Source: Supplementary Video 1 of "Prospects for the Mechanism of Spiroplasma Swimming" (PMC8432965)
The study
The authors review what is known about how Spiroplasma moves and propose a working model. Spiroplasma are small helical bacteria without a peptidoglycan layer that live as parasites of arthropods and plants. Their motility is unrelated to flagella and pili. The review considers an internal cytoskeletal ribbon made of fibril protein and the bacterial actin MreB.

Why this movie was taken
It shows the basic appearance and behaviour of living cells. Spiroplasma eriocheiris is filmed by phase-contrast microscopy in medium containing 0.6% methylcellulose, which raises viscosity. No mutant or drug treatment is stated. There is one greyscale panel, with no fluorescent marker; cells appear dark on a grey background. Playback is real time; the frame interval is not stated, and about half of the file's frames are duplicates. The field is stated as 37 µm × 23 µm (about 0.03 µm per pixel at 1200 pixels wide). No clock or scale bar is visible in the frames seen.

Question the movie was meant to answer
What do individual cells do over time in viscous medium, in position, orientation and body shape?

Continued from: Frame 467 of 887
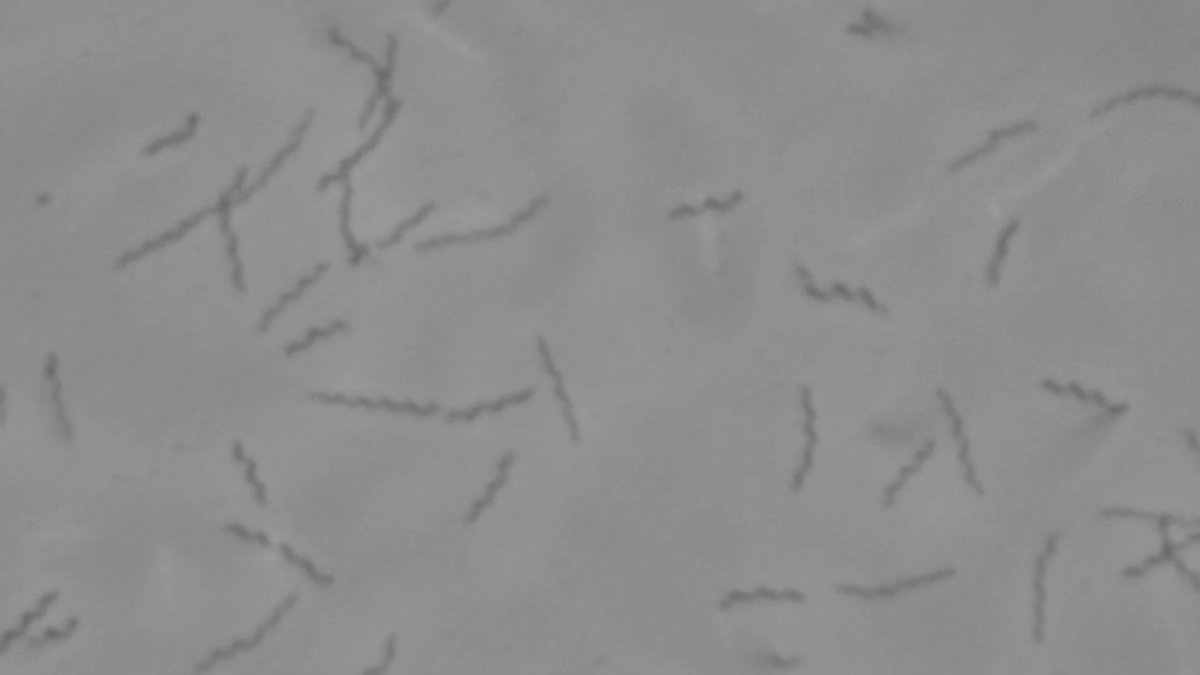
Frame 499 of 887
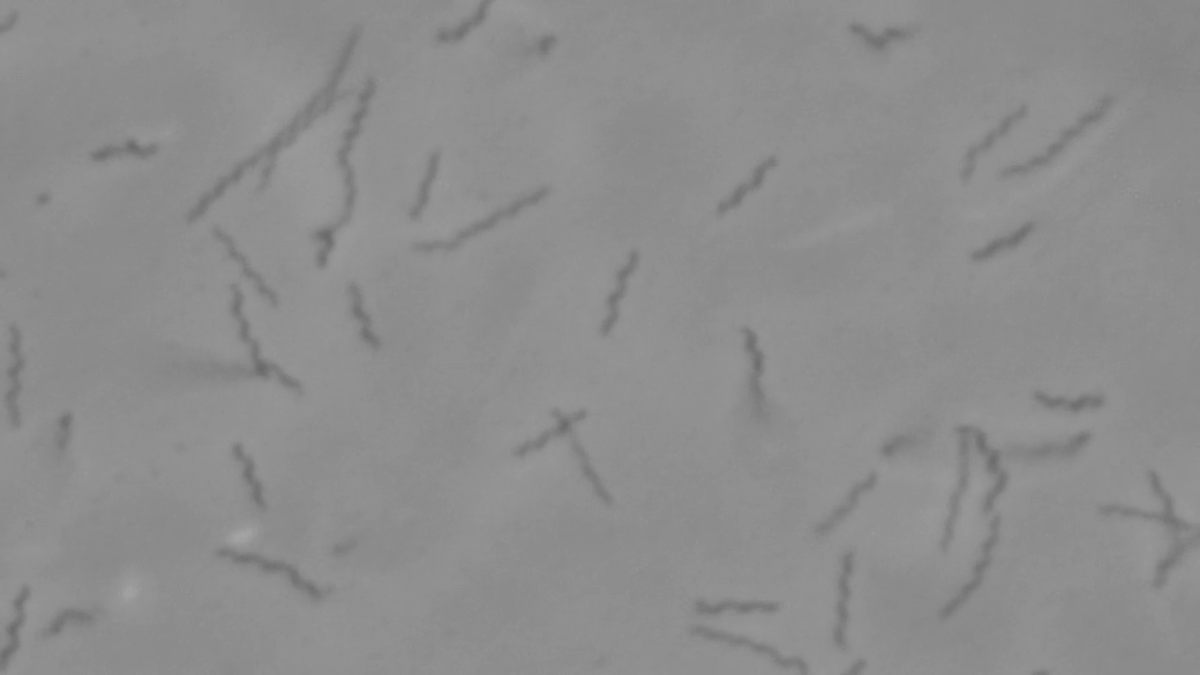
Cells' thrust is carrying them through contacts, and a cell that was being passed can itself become the passer. The short cell left nearly still below the tangle now reaches a slender neighbour, crosses it and swims clear, about 5 µm in all. Its former partner moves about 4 µm the other way while its leading end blurs, so it is probably swimming out of the focal plane. Right of centre, another cell rises into focus.

Farther right, a roughly 3 µm cell shows the kink mechanism clearly as it advances about 6–7 µm into a loose ring of neighbours. A bend enters near its leading end, slides to the rear and vanishes; a second bend of opposite sense then does the same within about six frames. Each stays almost still in the medium while the body moves past it. This fits successive handedness switches along the ribbon, though the handedness of each segment cannot be read here.

The tangle's bridge to the upper cells breaks early. A left arm joins it, then leaves to meet another cell, and an upper arm later reconnects, while the junction drifts only about 1 µm. That supports weak, reversible adhesion. The nearly 8 µm upper-left body was assembled by separate cells aligning, not growth.

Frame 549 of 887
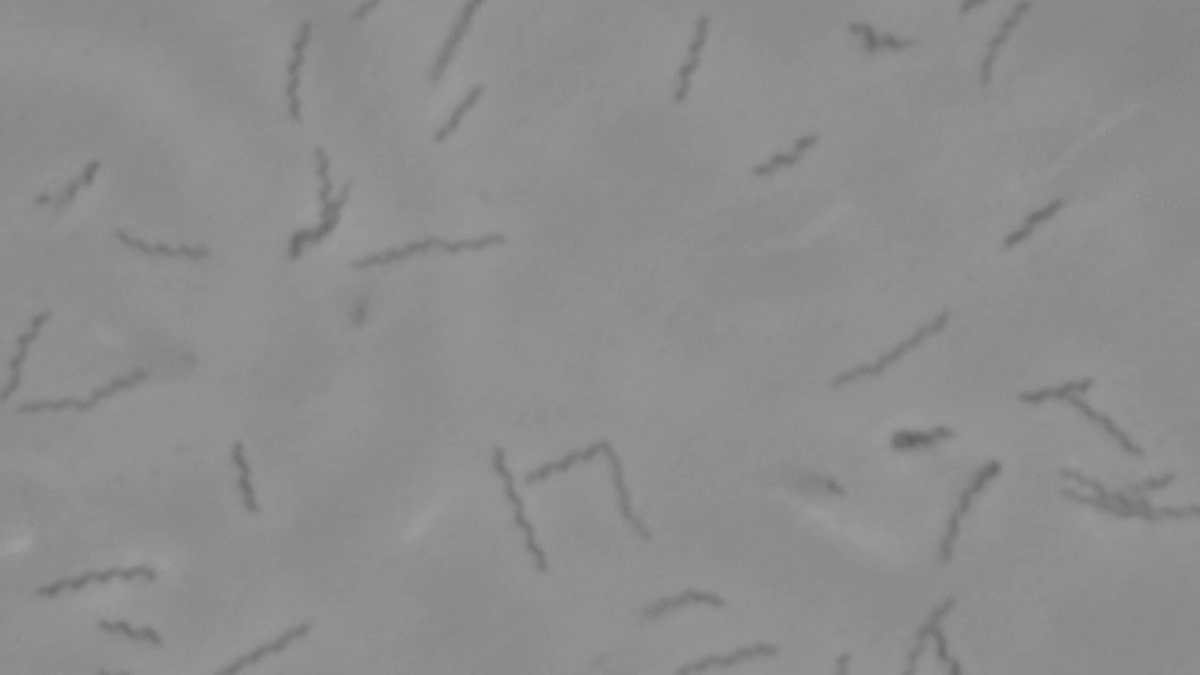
The cells' thrust is taking apart the upper-left assembly, which strengthens the reading of it as separate cells in temporary contact. One cell slides out, crosses a slender neighbour that barely shifts and continues about 8 µm down and left. The remaining long body later comes apart near the upper edge, probably into two more cells.

A bent, roughly 4 µm cell left of centre straightens, then arches and steepens as it travels about 9 µm rightward, repeatedly reshaping while still gaining ground. At upper right, two cells briefly align end to end, then part. The upper one bends sharply while alone and straightens again, so contact did not impose that bend. The lower one swims away down and left with a bend that starts near its leading end, holds nearly still in the medium and leaves at its rear, a kink passing along the whole body.

The centre pair separates, but the shorter cell turns back and rejoins, suggesting reversed thrust. The tangle's upper arm leaves and an arm later regathers at a junction that moves less than about 1 µm. A cell beneath it shrinks to a blurred spot, probably tilting out of focus.

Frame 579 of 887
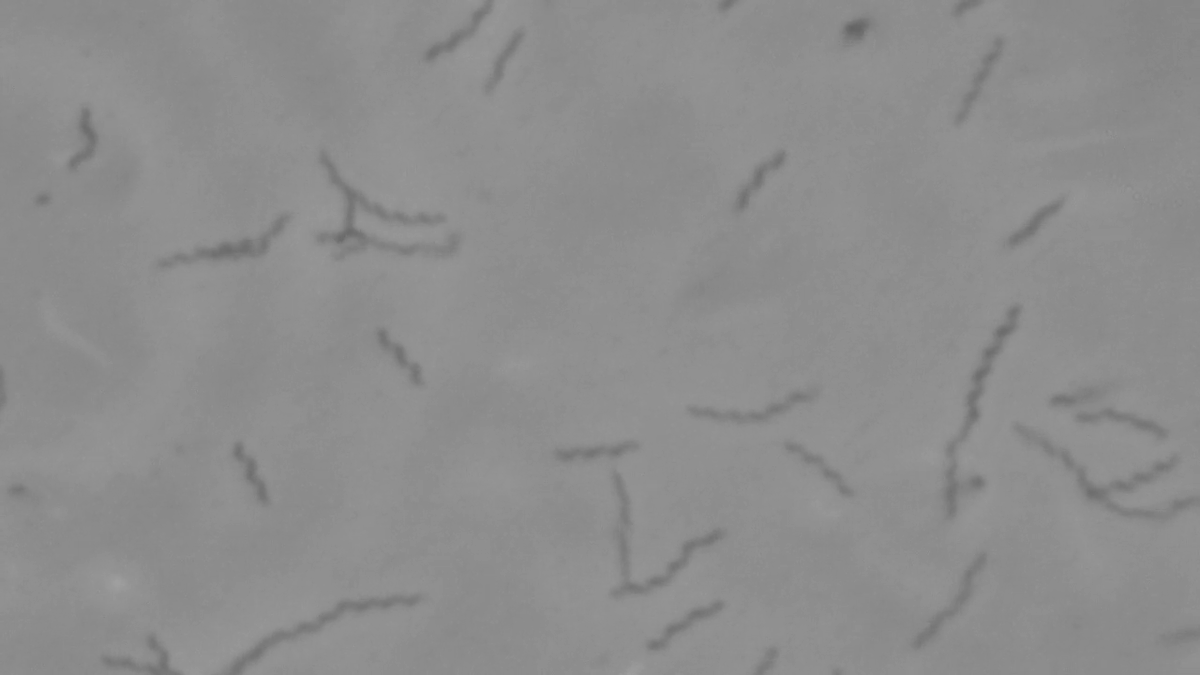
One cell at right shows how far this wall-less body can fold and recover: a compact dark shape opens into a small loop, uncoils into a cup, then straightens to about 3.5 µm and swims up to align with a neighbour. The quick recovery fits a flexible membrane with a ribbon that restores the helix; a handedness switch may have helped, but no kink is traced. Nearby, another cell advances about 4–5 µm leftward while changing from oblique to cupped.

Swimming again exchanges members of the tangle. A cell descends into it from above, and the right-hand cell joins. One arm meets the left-hand cell end to end, then leaves and slides along it, so their combined length falls from roughly 6 to 4 µm as the middle thickens. The junction drifts about 1–1.5 µm, so mutual adhesion or overlap looks as plausible as a fixed glass site.

The blurred cell beneath returns to full length, supporting tilt in depth. The n-shaped centre body splits at its corner, revealing two cells.

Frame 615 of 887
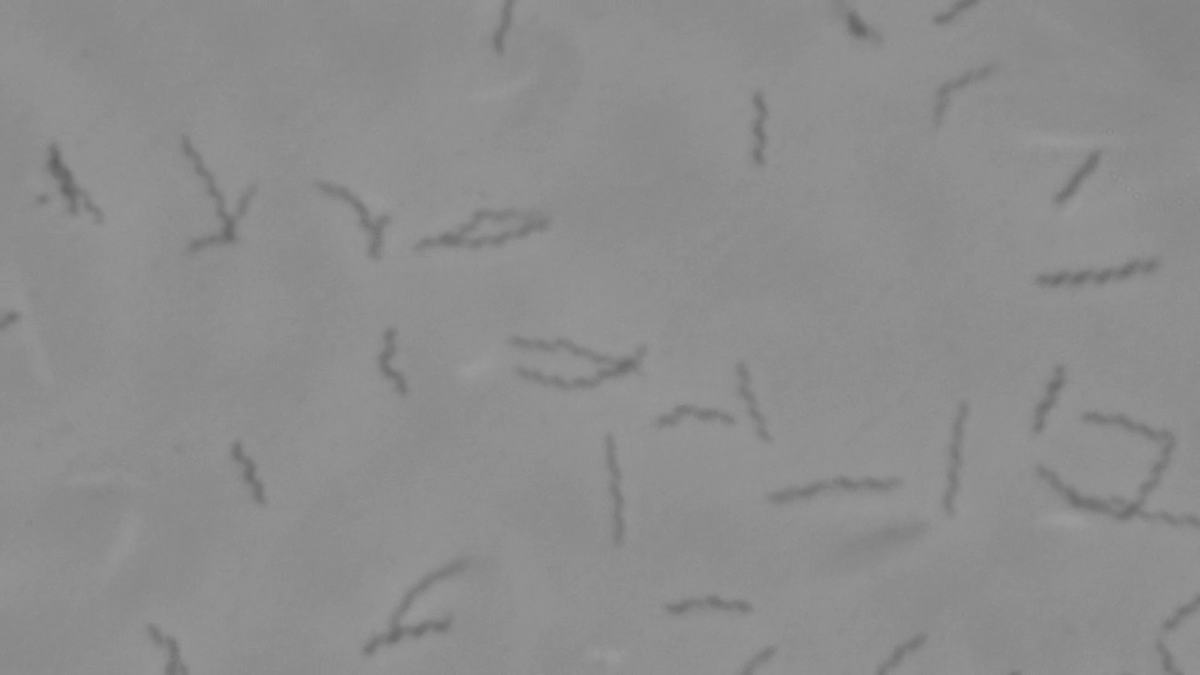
The upper-left tangle is now largely dissolving, and cells' own thrust probably does it. Its two right arms meet at their tips, close side by side into one thick bundle, then move clear of the junction and reopen as two helices joined near their ends. At the old junction, a curved cell with a forked end remains, so any sticky site there holds poorly.

The thickened left-hand pair slides apart. One cell reaches a short neighbour and bundles with it; the other stays nearly in place until a newcomer, rising into focus, meets it. Long bodies at lower left and right also resolve into separate cells, again arguing against division.

Below the tangle, an isolated cell goes from oblique to steep, zigzag, cupped and sharply bent within about 1 µm. A cell lower at left keeps its shape, angle and place throughout, perhaps inactive or stuck. The contrast makes general flow an unlikely cause of such bending and favours an internal drive, though no kink is resolved.

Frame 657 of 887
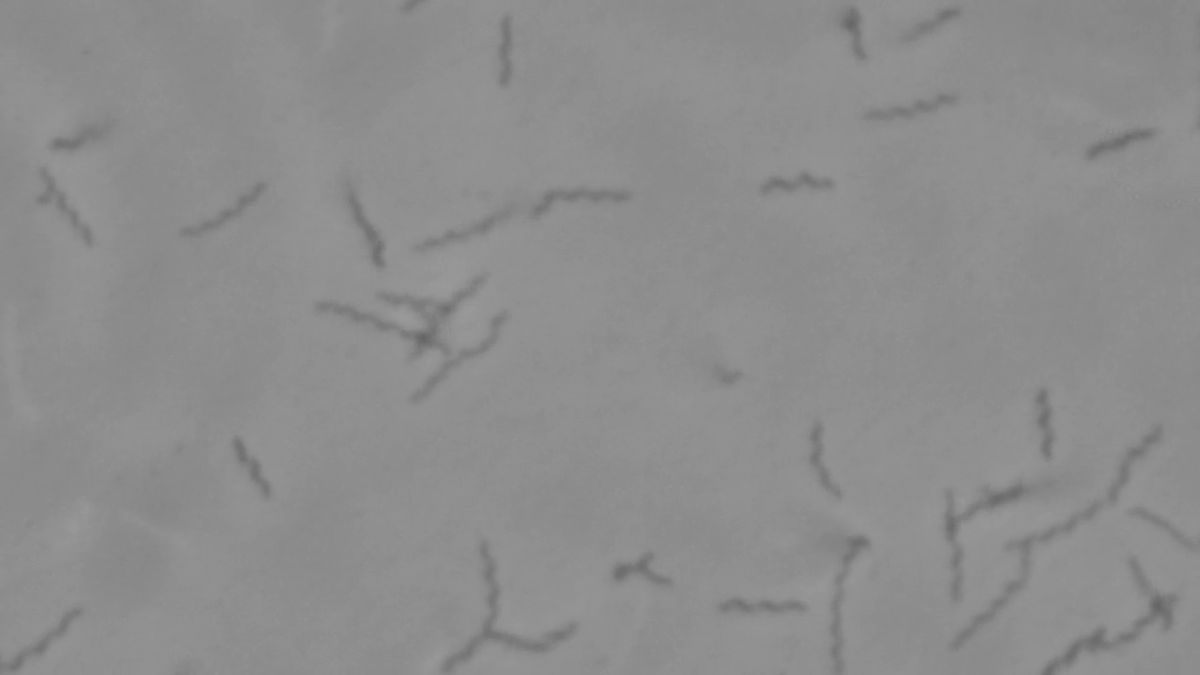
Swimming cells are now building a new tangle a little way from the old one. A pair joined near its ends moves left until it reaches the cell that had been flexing in place. Another cell slides out of the left-hand group, travels about 3–4 µm and joins them. The new branched junction lies about 3 µm below the old one, so a single sticky site on the glass cannot explain both; chance encounters followed by weak cell-to-cell adhesion or helix overlap could. The old site still holds, however: a forked cell and the near end of the pair above the new tangle keep their places there within about half a micrometre.

Other contacts release. The loose ring at right opens: one member slides along a short cell and emerges beyond it, shifting that cell less than 1 µm. The pair at the old site draws out end to end, from about 4 to nearly 7 µm, while that anchored end stays put.

Below centre, an isolated cell of about 3.5 µm arches, straightens, then abruptly becomes compact and three-tipped. The third tip grows out of a sharp bend as the two arms shorten, and no neighbour arrives, so the wall-less body has probably folded or doubled over on itself, partly tilted. The cell I called perhaps inactive rocks slightly in place, so a tethered, active cell now fits better.

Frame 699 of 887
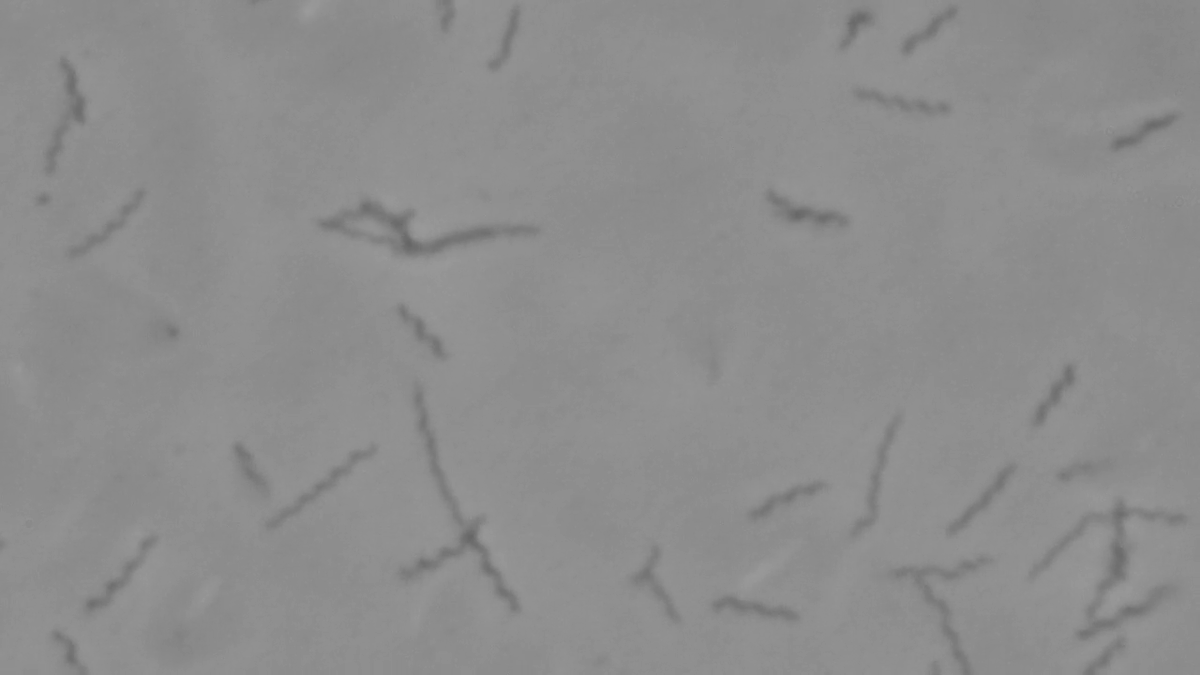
The cells' thrust is unbuilding the new tangle almost member by member. The left-hand cell leaves and swims away, then shrinks to a blurred spot, probably tilting out of focus. The lower cell briefly docks end to end with a short member, then continues about 5–6 µm down and left, nearly straight with its coil intact. The short member then detaches. The remaining curved cells swing up and bundle with the pair above. So contacts probably hold loosely, and cells regroup wherever they meet.

Near centre, a cell travels about 7 µm rightward into a neighbour. Their combined length falls from nearly 6 to about 2.5 µm as they darken, so the helices slid alongside each other. Below the tangle, a 7–8 µm body straightens from a bent end-to-end pair and is crossed by a third cell.

The tethered-looking cell tilts obliquely and swings back, supporting activity without progress. The compact branched shape below centre keeps three tips throughout and gains no material, so a single cell's fold can apparently persist, unlike the loop that opened quickly earlier; a second cell standing in depth is not excluded.

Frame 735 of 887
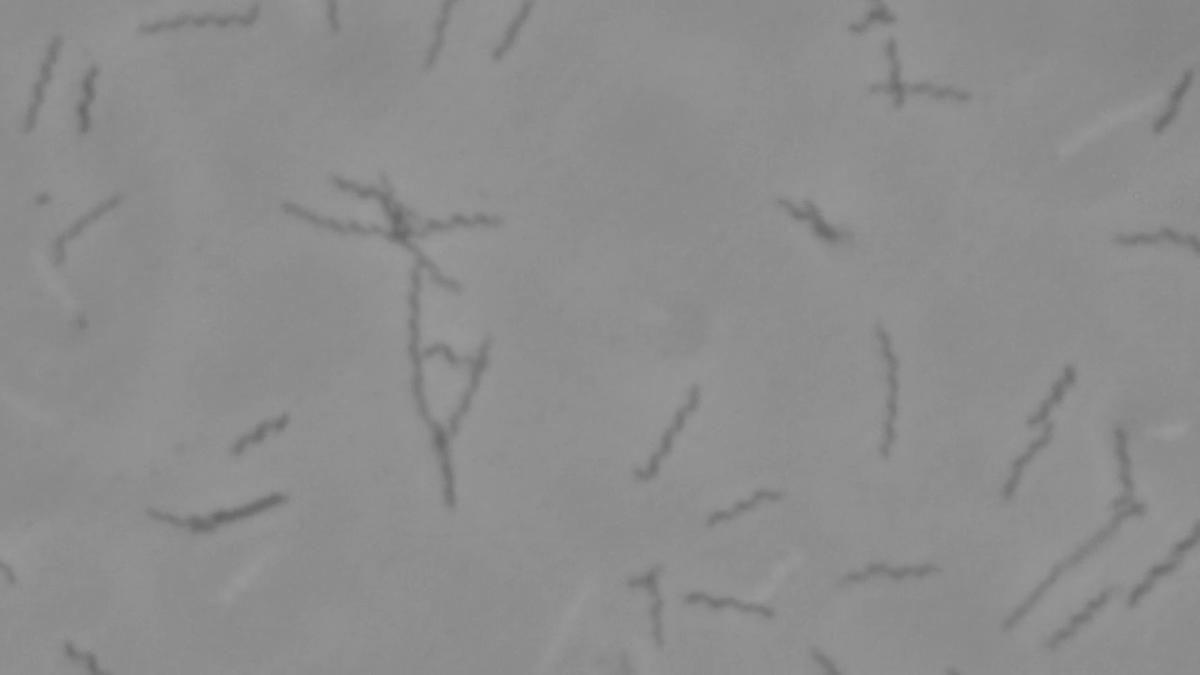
Thrust is driving cells past one another again, and the straight body below the tangle proves to be at least two sliding cells. The crossing cell slips off its lower end and swims about 8 µm away, up and to the right. The body's upper part meanwhile rises past the short member that had detached from the tangle, touching it at a hook. A lower member then splays out as a side arm, and the short cell bridges the two arms, shifting only about 1 µm.

The tangle opens from a bundled loop into a star, its junction moving less than 1 µm, and the rising cell reaches one of its lower arms. At left, two cells dock end to end, then slide together as their combined length falls from about 6 to 4 µm and they darken.

Beside them, the tethered-looking short cell bends sharply and swings its lower end up to the opposite diagonal, while its other end stays within about half a micrometre of the place it has held so far. That is how an active cell attached by one pole should move; in other work S. eriocheiris cells sometimes attach to glass and keep switching (PMC5289999). Bending can thus reorient a held cell without net travel.

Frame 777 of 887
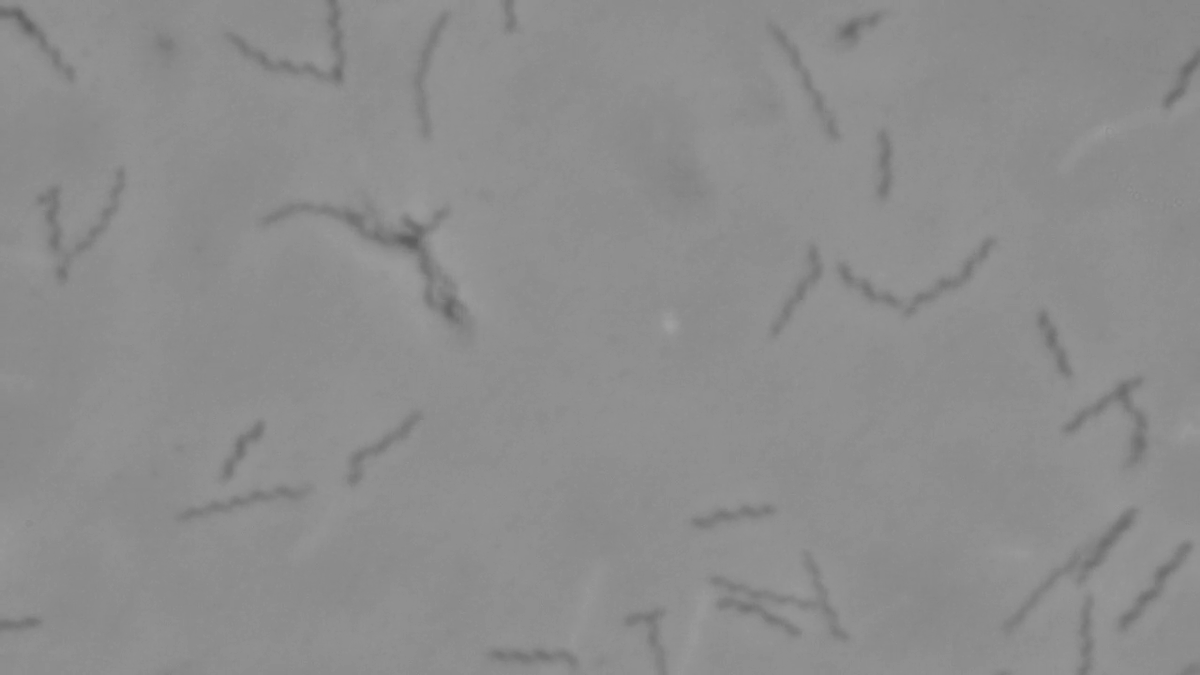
The tangle is drawing in its neighbours and compacting. The long lower body slides about 5 µm up into it, and the arms close side by side, turning the star and loop into a thick, branched bundle whose junction shifts less than 1 µm. The bridging short cell rises with them and disappears among the bundled helices. Thrust plus weak adhesion or intertwining could cause this.

The left-hand pair instead slides through contact: a dark bundle splays into two helices, draws out to about 7 µm end to end, then separates. Beside it, the tethered-looking cell arches, straightens and tilts within about 1 µm.

Near centre, a roughly 3 µm cell travels nearly 8 µm upward before it blurs, probably swimming out of focus. Bends of alternating sense follow one another down its body, each running from the front third to the rear in about four to six frames, including the chevron midway. Steady progress here thus goes with a regular train of kinks, as repeated handedness switches along the ribbon should produce. Another cell advances steadily about 6–7 µm from the right edge to meet a cell.

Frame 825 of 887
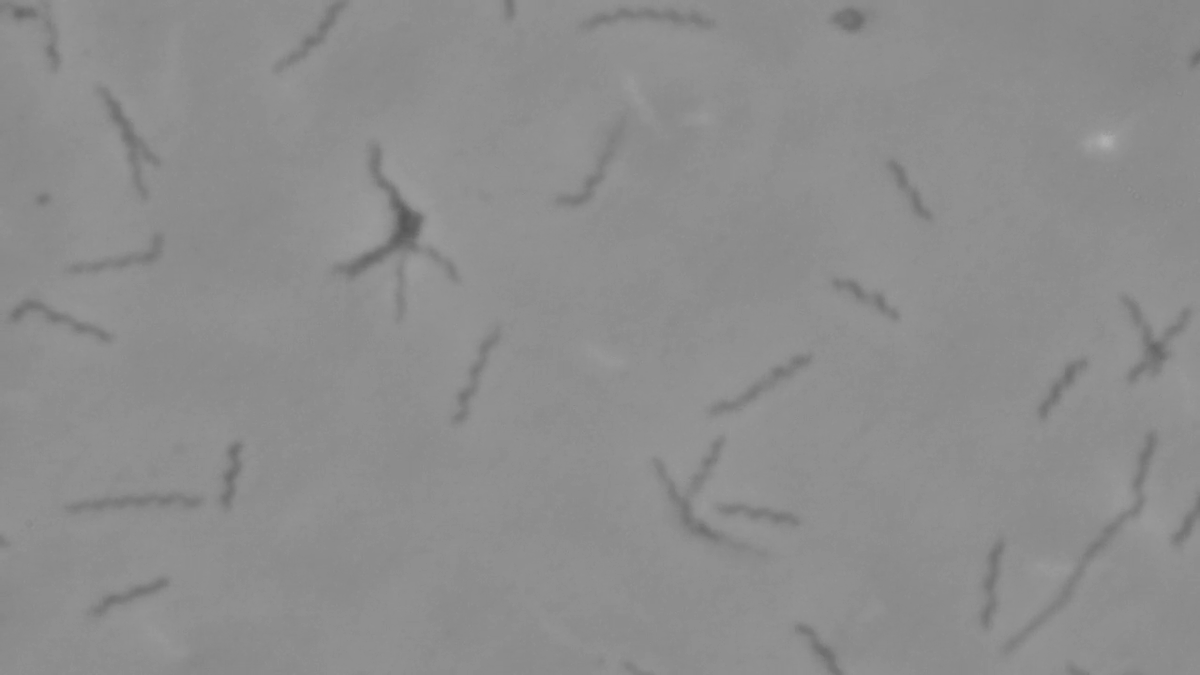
The tangle opens and closes again under the cells' own thrust. The thick bundle unpacks into a star of about seven radiating arms around a junction that shifts less than 1 µm, then fewer, thicker arms remain as helices probably realign side by side. So last interval's compaction was temporary. Most arms appear to meet near one end; adhesive cell ends could do this, as could helices crossing at a shared point.

Membership changes too. The long left arm breaks, a cell descending from above joins, and later a right-hand arm leaves. The two freed cells travel nearly 4 µm in opposite directions, and each ends sharply bent at its trailing end. In the right-hand one the bend can be followed from about 1.3 µm behind the tip to the rear within some four frames, and in the left-hand one it appears near mid-body just before. A kink has therefore run rearward in both, as a handedness switch along the ribbon would.

Below, an isolated cell advances steadily about 3.5 µm while straightening. At lower left, a slender cell docks end to end with a short one, then separates, so contacts remain reversible.

